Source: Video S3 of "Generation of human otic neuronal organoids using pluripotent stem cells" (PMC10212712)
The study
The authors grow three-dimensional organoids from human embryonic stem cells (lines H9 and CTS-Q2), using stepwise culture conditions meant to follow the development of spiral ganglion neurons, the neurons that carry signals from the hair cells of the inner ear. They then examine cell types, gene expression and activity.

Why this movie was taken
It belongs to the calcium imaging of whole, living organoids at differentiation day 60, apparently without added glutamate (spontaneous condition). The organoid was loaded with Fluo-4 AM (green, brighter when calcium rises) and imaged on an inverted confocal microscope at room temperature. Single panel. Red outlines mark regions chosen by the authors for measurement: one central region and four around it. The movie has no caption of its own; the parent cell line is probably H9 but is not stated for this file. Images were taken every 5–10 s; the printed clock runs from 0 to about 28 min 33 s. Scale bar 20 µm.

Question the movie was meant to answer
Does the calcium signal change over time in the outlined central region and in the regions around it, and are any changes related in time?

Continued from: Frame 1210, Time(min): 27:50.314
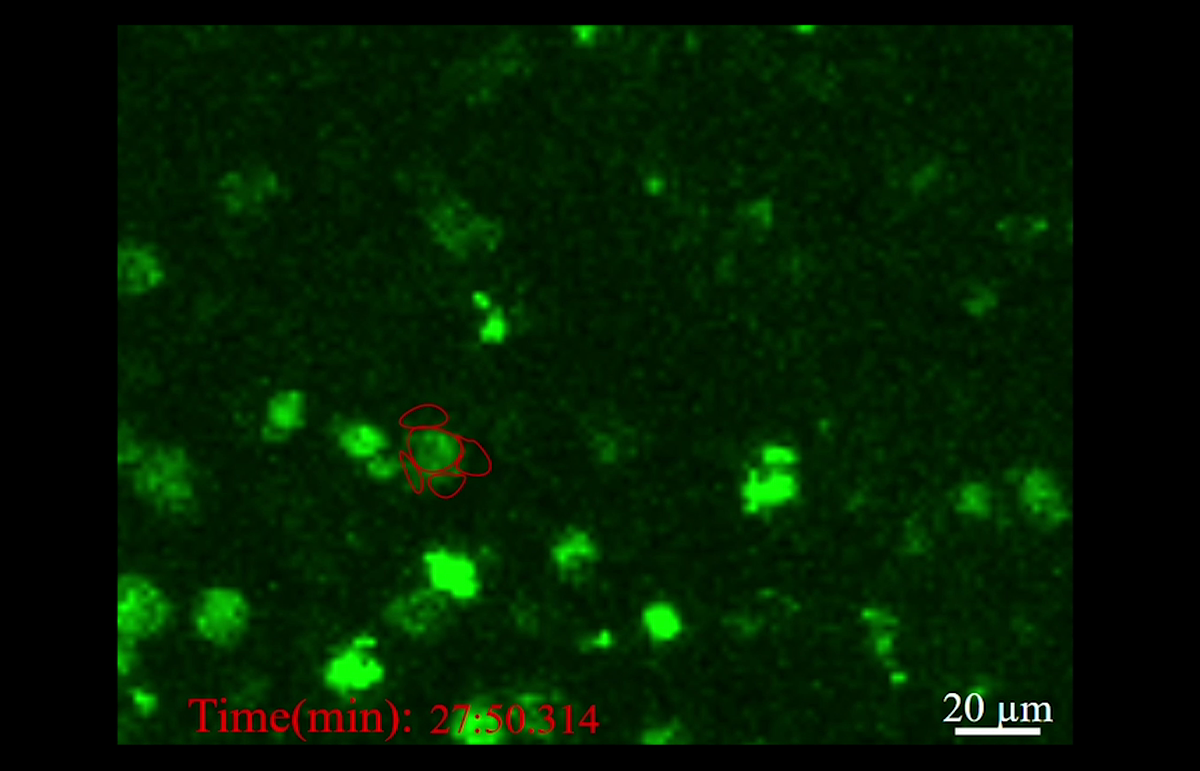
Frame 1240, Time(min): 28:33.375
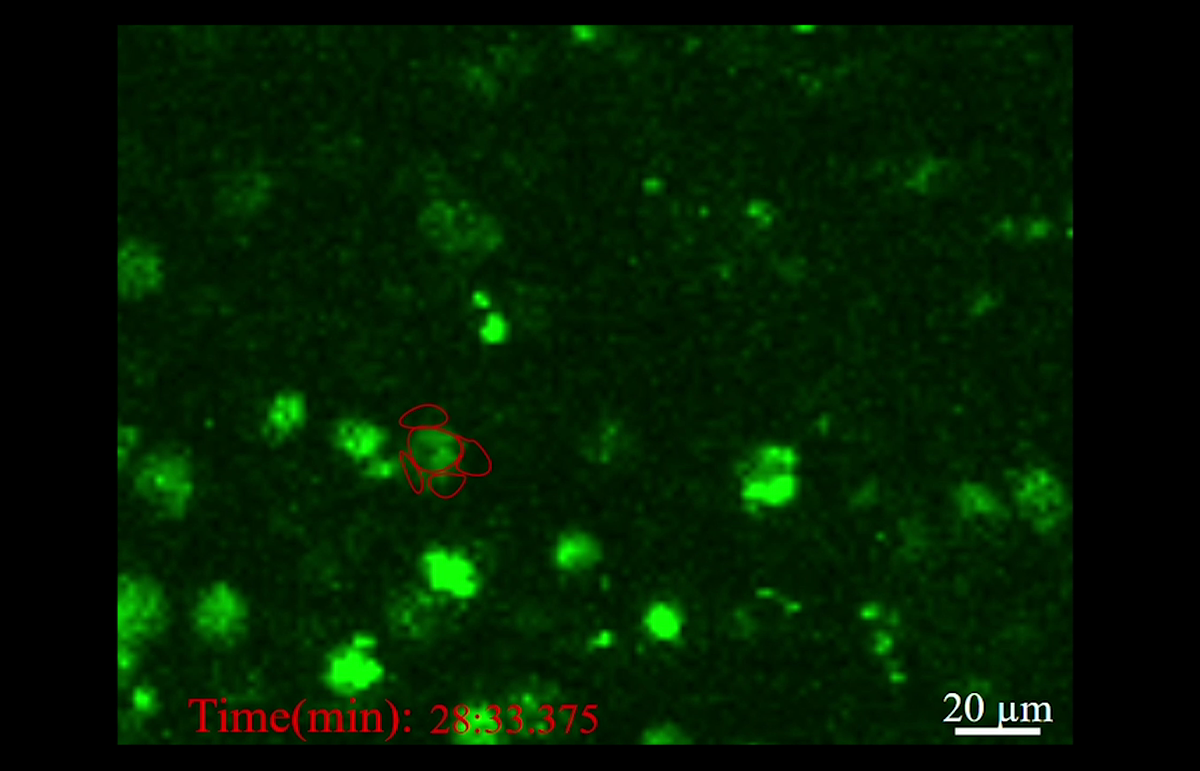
The central cell ends the recording at rest: it holds a modest, patchy signal from 27:50 through 28:33, with only sample-to-sample flicker, and the four surrounding regions stay mostly dark. About two and a half minutes have passed since its ninth peak, which is no longer than its shortest earlier gap. The recording therefore stops before the next rise would be overdue, and gives no evidence that the rhythm has ended. Resting signal has not climbed, so the cell still controls its calcium. The upper-left ring cell stays dim, and the adjacent pair stays steady.

Across the recording, calcium in the core rises and falls nine times without apparent added glutamate. In most events one lobe of the surroundings brightens with it, in a different place from event to event, sometimes a sample earlier and often clearing later. That shows a relation in time that is more than blur, but not its cause: processes or bulges of the same cell and coupled neighbours remain possible. The source, spikes or ER release, and the cell's identity also remain unresolved.

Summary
Cells in this day-60 organoid raise and clear cytosolic calcium, apparently without added glutamate. Fluo-4 reports the balance between calcium entry or ER release and removal by pumps and exchangers. The central cell runs nine cycles, peaking near 1:34, 4:35, 7:10, 10:19, 13:29, 16:30, 19:56, 23:14 and 26:07. Several onsets are nearly complete within about 9–17 s of a quiet baseline, suggesting a threshold process; clearance takes from about half a minute to two minutes. Onsets are about 2.5 min to 3 min 20 s apart, averaging about 3 min. Heights vary without a steady trend, the seventh being largest and the ninth smallest, and the recording ends before a tenth would be overdue. Other cells rise on their own schedules: the upper-left ring cell about every 111 s (15 rises), the right-edge cell twice strongly. Many stay steady, so no tissue-wide wave is evident in this plane. ER release with slow refilling, or intermittent spike bursts, could drive the cycles. Fluo-4 alone shows neither the source nor the cell's identity.

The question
Largely answered for timing, not for cause. Calcium in the central region clearly changes over time: it is modest at 0:00, very bright at 7:10, near rest at 14:03, bright again at 26:07 and at rest at 28:33. The surrounding regions change around the core's events, but unevenly: the gap between upper and right at 1:26, the right, lower and left together at 4:35, the lower at 13:29, the upper at 16:30, the right at 19:48 and the left at 26:07, while the third and eighth events show little beyond a rim. A lobe starts about 9–17 s before the core in the first, fifth, sixth and ninth events; in the others core and surroundings rise together or the core is no later. Lobes often clear more slowly than the core. The changes are therefore related in time, but sampling every 9 s, saturation in the strongest events and possible shared cytoplasm leave direction and cause open.

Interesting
First, the core's events begin abruptly after one or two minutes of rest and keep a loose three-minute rhythm to the end. A recovering variable, such as ER store filling or membrane excitability, could set the pace. In striatal neurons, slow spontaneous oscillations come from ER release and persist with tetrodotoxin (PMC6927941), but that is another cell type. I am confident of the repetition, not of the mechanism. Store depletion with thapsigargin, tetrodotoxin or calcium-channel block, and patch recording would separate the sources.

Second, a different lobe joins in different events, sometimes leading the core. Touching neighbours could take turns in triggering it; glia are one candidate, since satellite glia of zebrafish sensory ganglia have spontaneous calcium transients (PMC10564127). Alternatively the cell may push out processes or bulges; in a cancer cell line, calcium is raised in expanding membrane blebs (PMC7817837). The right lobe dimmed with its border roughly in place, which fits retraction poorly. My confidence in the changing lobes is high, in their nature low. Fast volumetric imaging with a membrane label, plus gap-junction or purinergic block, would test this.

Third, the upper-left ring cell keeps a steadier, faster rhythm with no fixed lead or lag to the core, suggesting local pacemaking rather than a synchronised network. My confidence is high for this pair and low for the whole organoid. Wider, faster imaging with cross-correlation, followed by neuronal and glial marker staining of the same cells, would help.

